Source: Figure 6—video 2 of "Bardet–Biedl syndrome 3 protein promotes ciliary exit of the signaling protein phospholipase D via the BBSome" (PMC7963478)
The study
The authors use the green alga Chlamydomonas reinhardtii to ask how the small GTPase BBS3 and the BBSome, a complex of eight Bardet–Biedl syndrome proteins, interact at the basal body and in cilia, and what this means for the signaling protein phospholipase D. They combine mutants, biochemistry of isolated cilia and live imaging.

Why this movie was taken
It shows BBS5, a BBSome subunit, tagged with yellow fluorescent protein (BBS5::YFP) and expressed in clip1, a mutant strain with a paromomycin-resistance cassette inserted in the BBS3 gene. The companion video 1 shows the same tag in wild-type CC-5325 cells. Imaging is by total internal reflection fluorescence (TIRF) microscopy with a 100× objective. Single grayscale panel; bright signal is BBS5::YFP. Acquired at about 15 frames per second and played in real time. No clock, scale bar or labels are visible in the frames supplied, and the ciliary base and tip are not marked.

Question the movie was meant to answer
How does BBS5::YFP behave in cilia of clip1 cells over time?

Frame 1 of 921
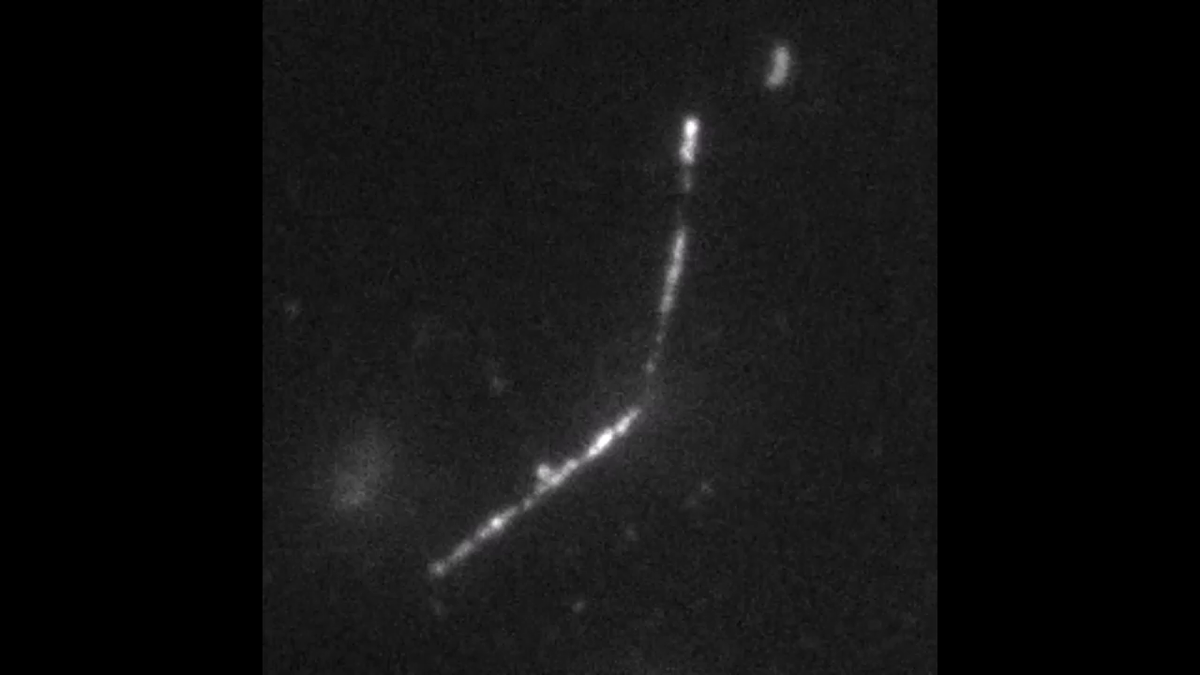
Chlamydomonas swims and glides with two cilia, each a microtubule axoneme inside a membrane. Intraflagellar transport (IFT) trains run along it, kinesin-2 driving them to the tip and dynein-1b back to the base. From other work, the BBSome rides these trains as an adaptor that helps carry membrane-associated proteins such as phospholipase D out of the cilium. BBS3, an Arl6-type GTPase, switches between GDP and GTP forms and in its GTP form can recruit the BBSome to membranes. In clip1 the BBS3 gene is disrupted, so the movie tests whether the BBSome can still enter cilia and travel there without normal BBS3.

BBS5::YFP is already inside the cilia of this mutant: it traces a long bent line, probably the two cilia of one cell meeting near the dim bend, though one cilium is not excluded. So at least this subunit reaches cilia despite the lesion. It lies unevenly, in compact puncta and longer bright stretches, as expected if BBSomes ride in clusters on trains, but stalled accumulations would look similar. The dim gaps may partly be membrane lifted out of the thin TIRF layer. The small knob on the side could be a membrane bulge or attached debris. One frame cannot show movement or direction.

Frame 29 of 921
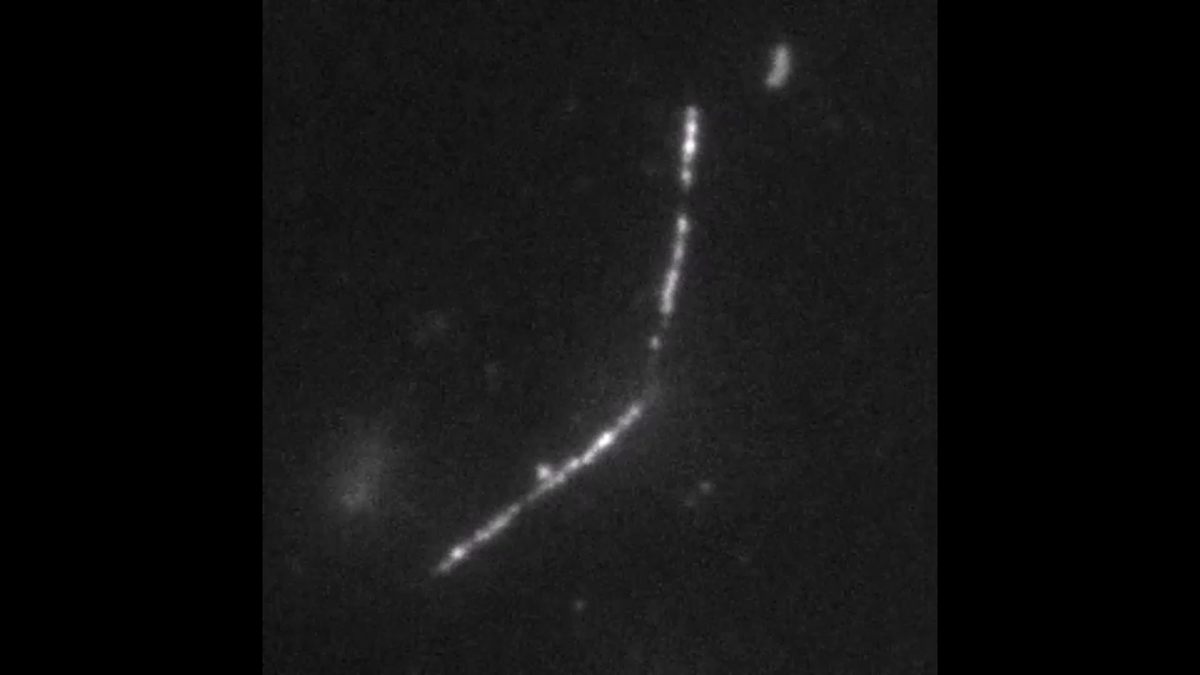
Part of the BBS5::YFP pool is moving directionally in the clip1 cilia, so BBSome cargo can probably still couple to IFT despite the BBS3 lesion. In 28 frames, one punctum on the arm with the knob travels steadily away from the bend, covering roughly a sixth of that arm and stopping short of its far end. A fainter punctum just across the bend barely moves at first, then advances more slowly along the other arm, and farther out on that arm another cluster leaves the middle stretch and moves outward. Outward motion on both arms, which are nearly equal in length, strengthens the two-cilia reading: the bases would lie at the bend, and kinesin-2 would probably be carrying these clusters tipward. Steady, one-way travel fits motor transport better than diffusion.

Other BBS5 does not visibly advance. The brightest patch near the bend stays put, as would stalled complexes or overlapping trains not resolved here, and the side knob is also fixed. Near the other arm's far end, a compact cluster spreads into beads, and by the end of the interval one bead has separated from it and started toward the bend. It has covered less than a tenth of the arm, so this is only the possible start of a dynein-1b-driven return.

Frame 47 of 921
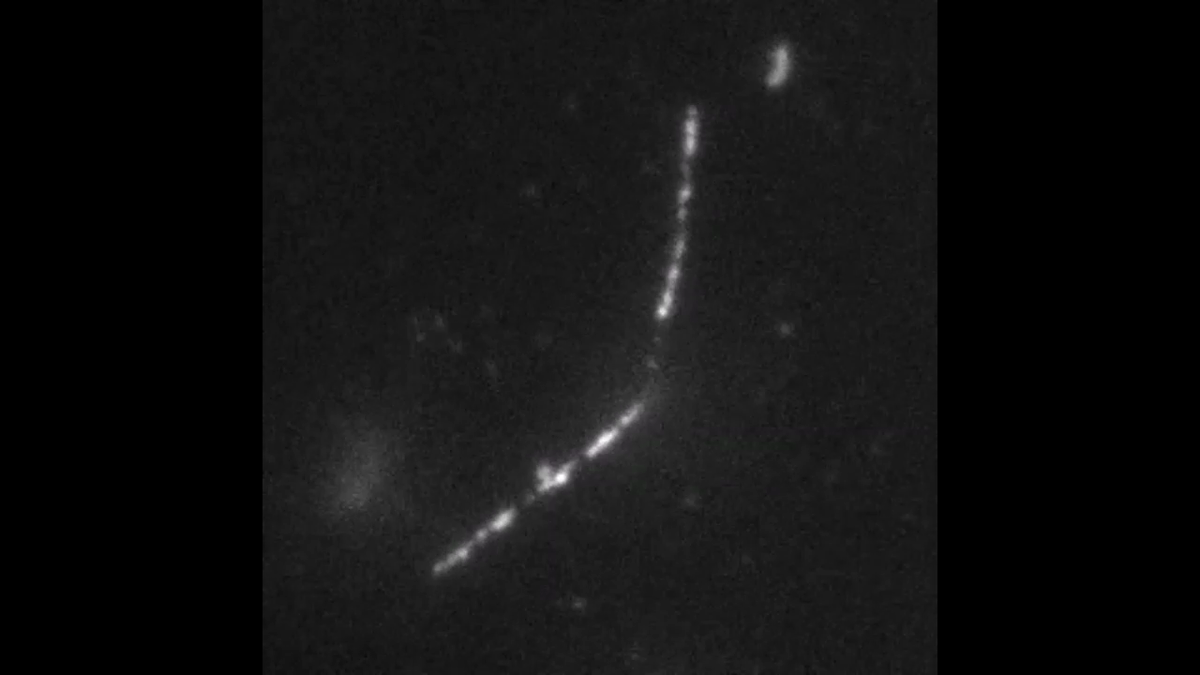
BBS5::YFP is now moving in both directions in the clip1 cilium. On the knobless arm, the bead that left the end cluster continues toward the bend by about an eighth of the arm, while a cluster from the middle stretch moves tipward by a similar amount. The two meet in the dim gap about 14–16 frames into the interval and separate again at similar speeds, so they probably pass each other on different trains. Steady baseward travel is what dynein-1b would produce, although the motor itself is not labelled.

Outward supply also continues. The punctum nearest the bend on this arm advances steadily by just over a tenth of its length and catches up with the bright stretch ahead. A very faint spot is left at the bend behind it, possibly a new cluster entering from the base.

On the other arm, a punctum beyond the bright patch first sits still, then moves outward to the base of the knob, where the BBS5 signal brightens. This stop-and-go suggests variable motor engagement. The patch itself stays put, which fits a stalled pool better than trains passing through.

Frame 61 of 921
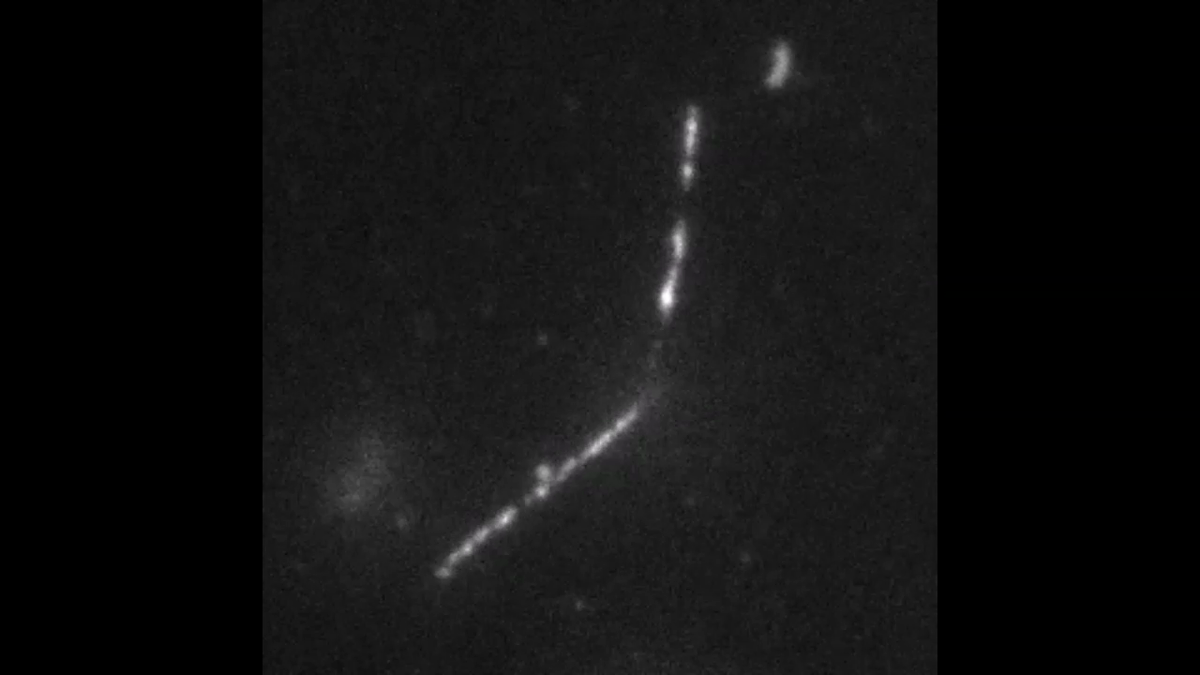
BBS5::YFP clusters that have just crossed are now moving apart, so opposite-direction transport in the clip1 cilium survives the encounter. On the knobless arm, the outer punctum moves tipward by nearly a tenth of the arm, mostly in the first half of the interval, and a gap opens behind it. Meanwhile, the returning bead moves baseward by about a tenth and reaches the far edge of the middle stretch, which makes that edge appear to draw back. This extends one continuous baseward run that began near the end cluster, as expected for dynein-1b-driven return of BBS5. The punctum nearest the bend also edges outward, then stops and brightens.

On the other arm, the bright patch near the bend holds until late, then spreads as the gap before the knob fills. This weakens my earlier reading of a stalled pool: overlapping or paused trains now separating seem more likely. BBS5 at the knob's base shifts outward and dims, so it was not retained there. The faint spot at the bend does not advance, leaving new entry from the base unsupported in this interval.

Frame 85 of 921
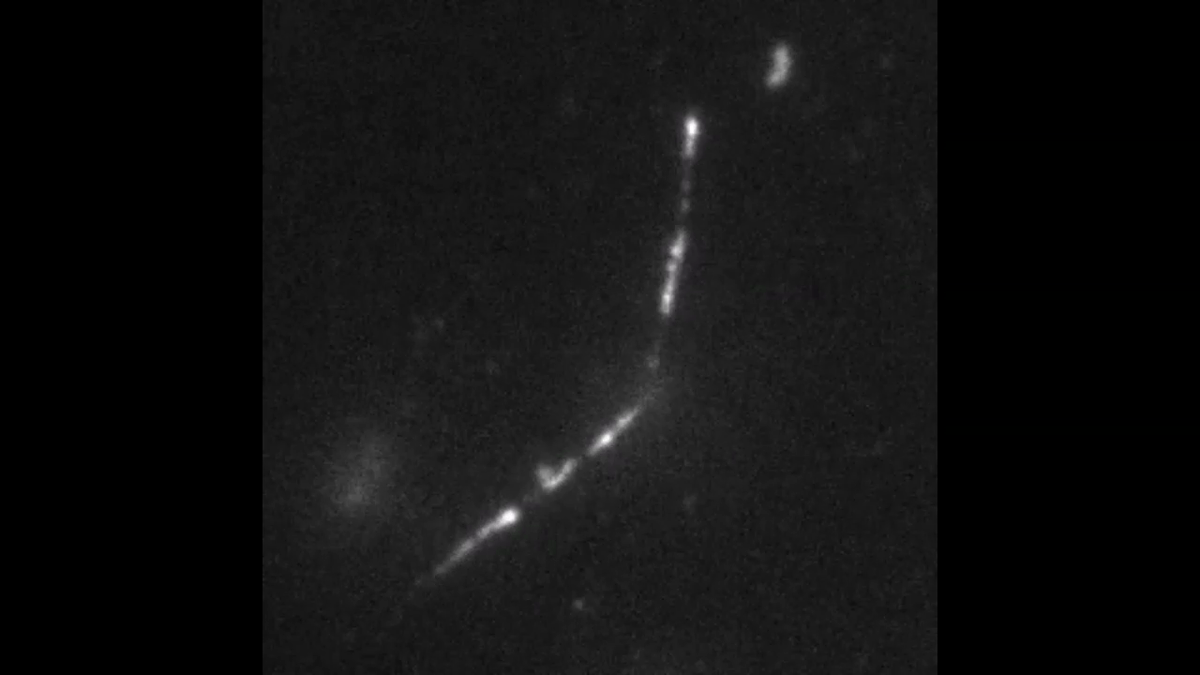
The returning BBS5::YFP bead completes a long baseward run in the clip1 cilium. On the knobless arm it moves by a further fifth of the length through the middle stretch and meets an outgoing cluster nearer the bend. Since it separated from the end cluster it has crossed more than two-fifths of the arm, faster than most outgoing clusters, as dynein-1b-driven trains usually are relative to kinesin-2. Thus BBS5 can be carried back as well as out when the BBS3 gene is disrupted.

Outward transport continues. On the knobbed arm, the punctum that had left the knob's base advances steadily by roughly a seventh of the arm and reaches a nearly stationary cluster, making one bright spot. Behind it, another cluster separates from the stretch near the bend and reaches the knob's base, supporting passage of successive IFT-borne clusters rather than trapping there.

On the other arm, the outer punctum joins the end cluster, which later condenses and brightens. Faint BBS5 then fills the gap on its baseward side: one bead is clearly outgoing, and another is probably leaving the end cluster.

The knobbed arm's far end dims abruptly at the end, so membrane lifting out of the TIRF layer is as likely as BBS5 leaving.

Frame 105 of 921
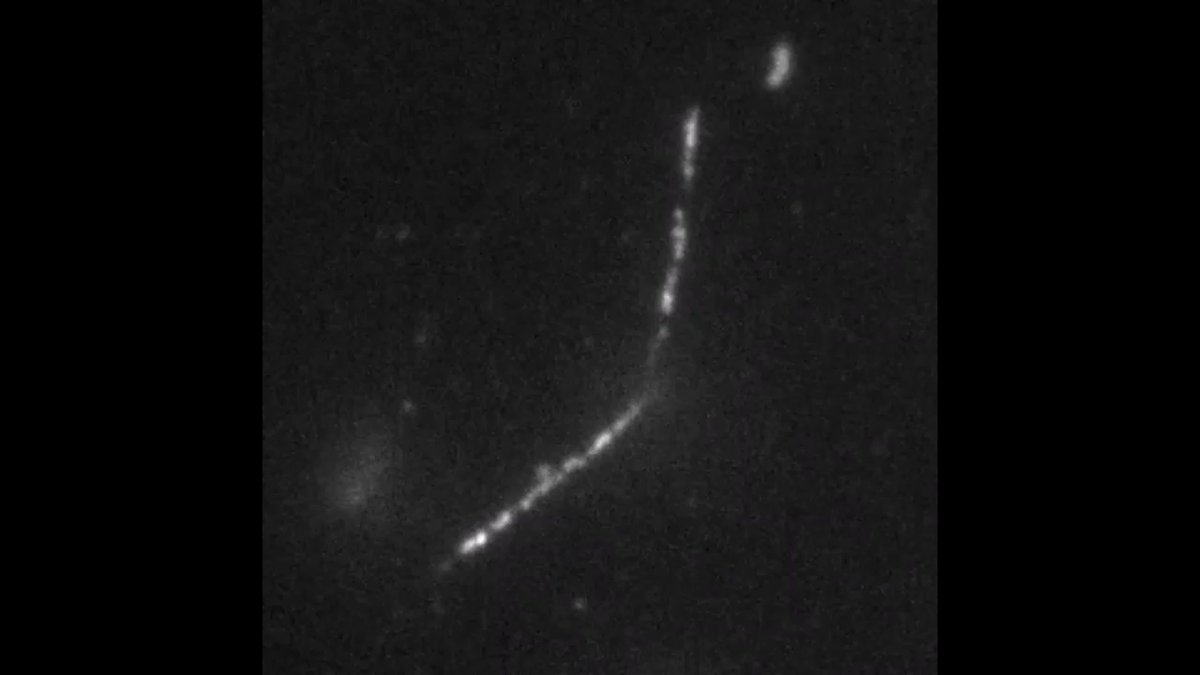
The BBS5::YFP cluster that merged with stationary material on the knobbed arm emerges on its far side, so the two were overlapping rather than joined. It moves on tipward by about a sixth of the arm at nearly its earlier rate, while some BBS5 stays at the original place. One part of the signal is therefore a travelling kinesin-2-driven cluster, and the rest is a slower pool or a stretch where the membrane lies closer to the glass and everything looks brighter.

Nearer the bend, the patch's leading edge creeps outward and then joins the signal at the knob, while the gap beyond the knob also fills with beads, at least some of which are outgoing.

On the other arm, the returning bead fades as it enters the dim region near the bend, so delivery to the base cannot be followed to its end. A faint punctum by the bend advances tipward by about a tenth of the arm. This revises my earlier note that it was not moving and makes fresh supply from the base more likely. The end cluster dims and lengthens baseward; both departures and newly arriving clusters could do this.

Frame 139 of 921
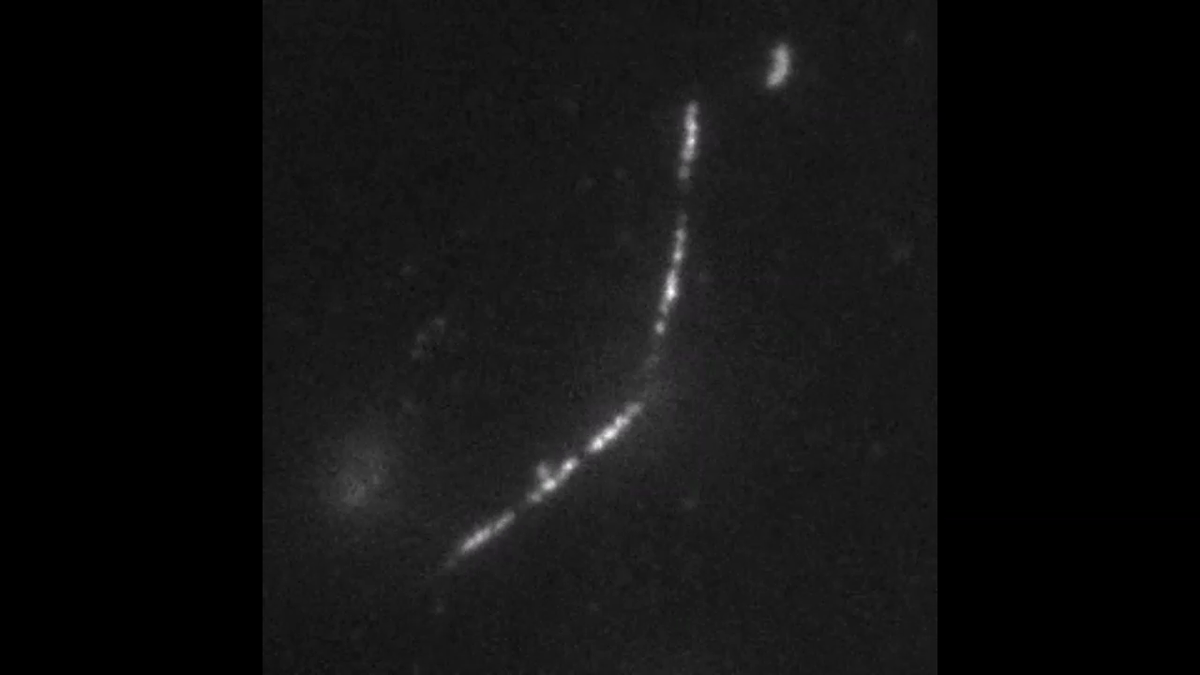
BBS5::YFP clusters follow one another outward along the clip1 cilium while other clusters travel back through them, the pattern expected of bidirectional IFT. On the knobless arm, a faint punctum emerges at the bend and advances by about a seventh of the arm without obvious pausing, and a dimmer one appears behind it near the end. Farther out, a pair of beads crosses the distal gap, covering about a fifth of the arm, and joins the end cluster. A fainter bead probably leaves that cluster and passes the pair, moving baseward by about a quarter of the arm. On the knobbed arm, a clearer bead travels from the knob to the patch near the bend, about a fifth of the arm, so the gap there fills partly from the tip side. Both return somewhat faster than the outgoing clusters.

If these arms are 10–12 µm long, outward speed is 0.9–1.05 µm/s at 15 frames per second. If the file stores every camera frame twice, as two companion movies do, it is 1.7–2.1 µm/s, matching BBS2::GFP in control cells (1.98 µm/s out, 3.21 µm/s back; PMC5703605). Slow transport should therefore not be inferred.

A small spot appears at the knobbed arm's far end, then fades; turnaround and membrane lifting cannot be distinguished.

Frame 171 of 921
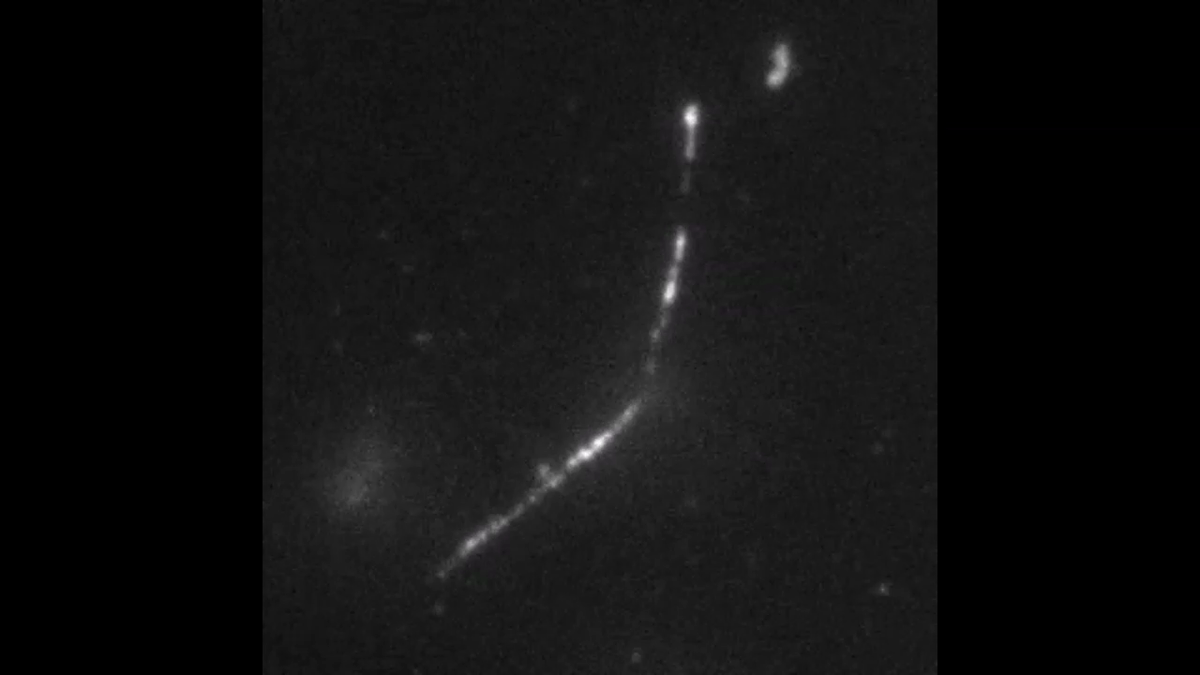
BBS5::YFP keeps arriving from the base of the knobless cilium and is gathering at its likely tip, where incoming IFT trains would stop and be remodelled before returning. The punctum nearest the bend moves tipward by about an eighth of the arm, faster in the first half, then slows and brightens as it packs against the stretch ahead. Faint BBS5 at the bend sits still for most of the interval, then moves off behind it. The end cluster shrinks to one bright spot with a weak tail. That tail could be late arrivals or early dynein-1b-driven return; the distal gap stays too dark for a cluster to be followed back across it in this interval.

On the knobbed arm, the patch near the bend does not simply hold. Its bright centre creeps outward from early in the interval and then speeds up, covering about an eighth of the arm before spreading toward the knob. This looks like a group of outgoing trains gathering pace, made brighter because every cluster brightens at this part of the cilium, rather than a stalled pool suddenly released. The arm's far end appears and disappears within a few frames, favouring membrane lifting out of the TIRF layer over turnaround.

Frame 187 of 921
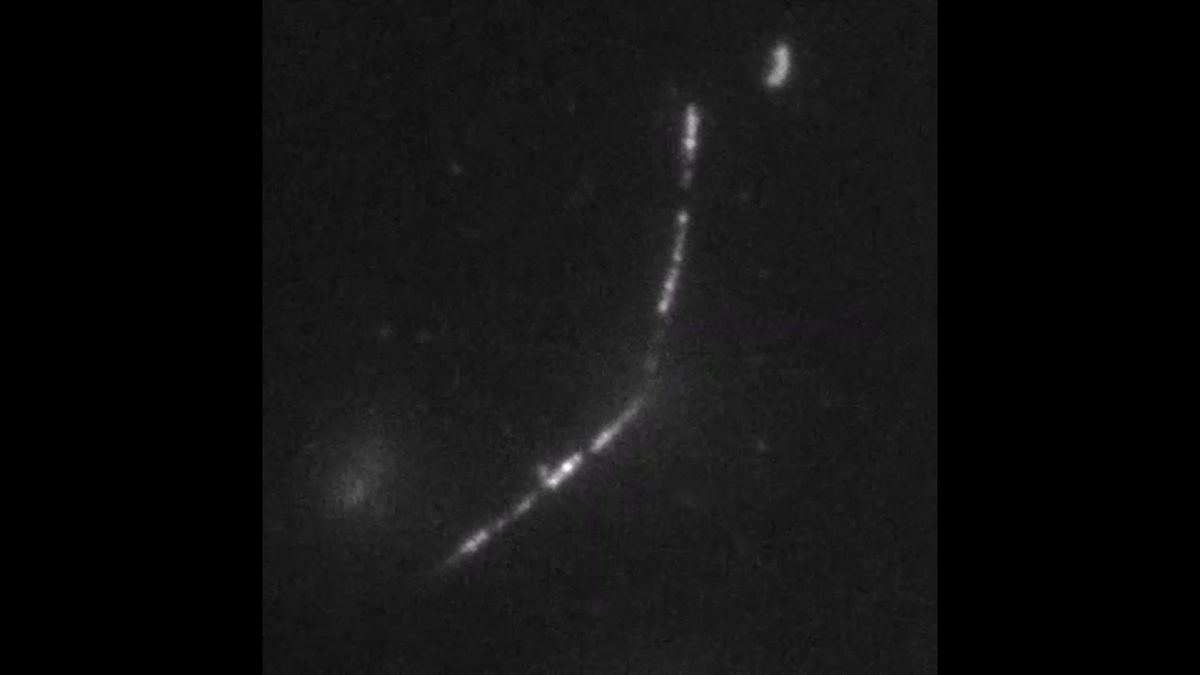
A bright BBS5::YFP cluster is separating from the patch near the bend of the knobbed cilium, continuing its outward run. The leading cluster travels tipward by roughly a fourteenth of the arm, mostly in the first few frames, then slows and brightens at the base of the knob. The trailing part stays behind and late on edges slightly back toward the bend, opening a gap. Trains that were overlapping may now be separating because they move at different speeds; dynein-1b-driven return of the rest is possible but could be mimicked by a new arrival.

On the knobless arm, the innermost distinct cluster advances by up to a tenth, while the front of the stretch ahead creeps into the distal gap as an outgoing cluster. At the tip, the brightest BBS5 shifts baseward only at the end of the interval. This could be the start of turnaround, or incoming clusters adding to the tail as the tip dims.

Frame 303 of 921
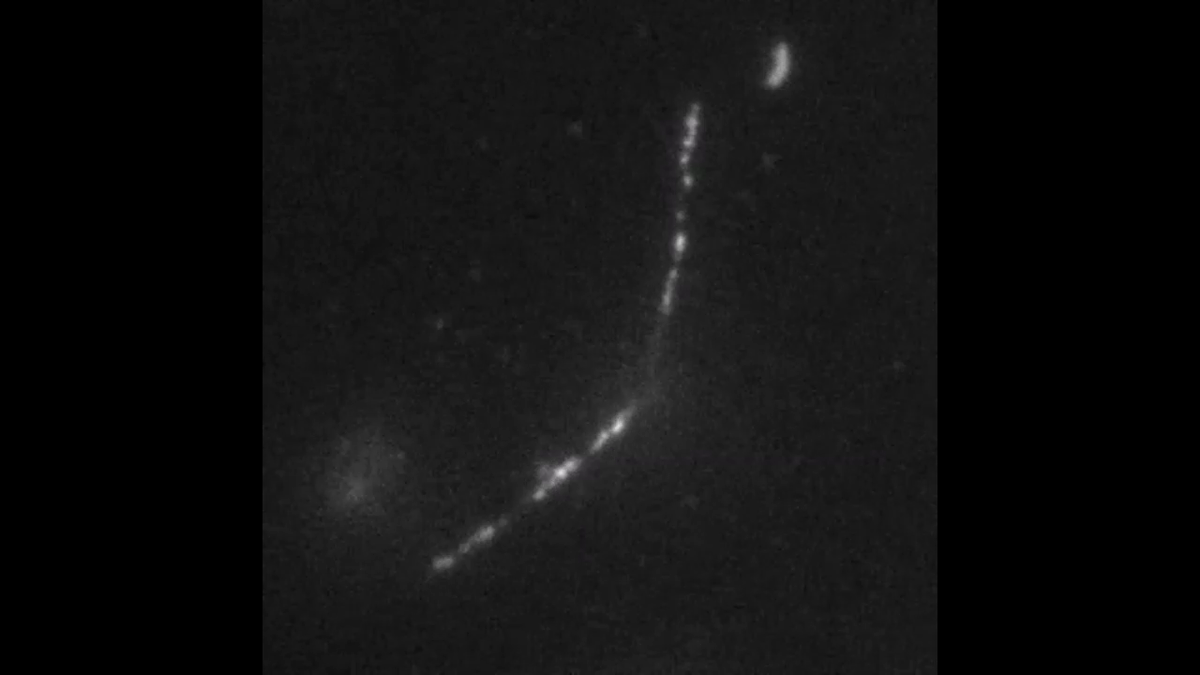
BBS5::YFP makes long outward runs in both clip1 cilia, and clusters pass the knob without being held. On the knobbed arm, the cluster at the knob's base continues tipward at a nearly constant rate through more than half the arm and reaches the far end about 100 frames into the interval, where the end spot appears. A second cluster starts near the bend soon after the first sets off and itself reaches the knob region by the end, with a third behind it. The bright spot that seems to form and re-form at the knob is thus successive trains passing a stretch where every cluster brightens, probably because the membrane lies closer to the glass there.

On the knobless arm, a punctum near the bend advances through about two-fifths of the arm in some 80 frames. Several fainter clusters cross the formerly dark distal gap ahead of it, nearly all of them outgoing, and the earliest reaches the tip. Repeated loading onto kinesin-2-driven IFT trains explains this well. A few short baseward traces are too faint to count as return.

The knobbed arm's end spot now persists and brightens just after a cluster arrives, so it is better explained as BBS5 delivered to the tip than by membrane lifting alone.

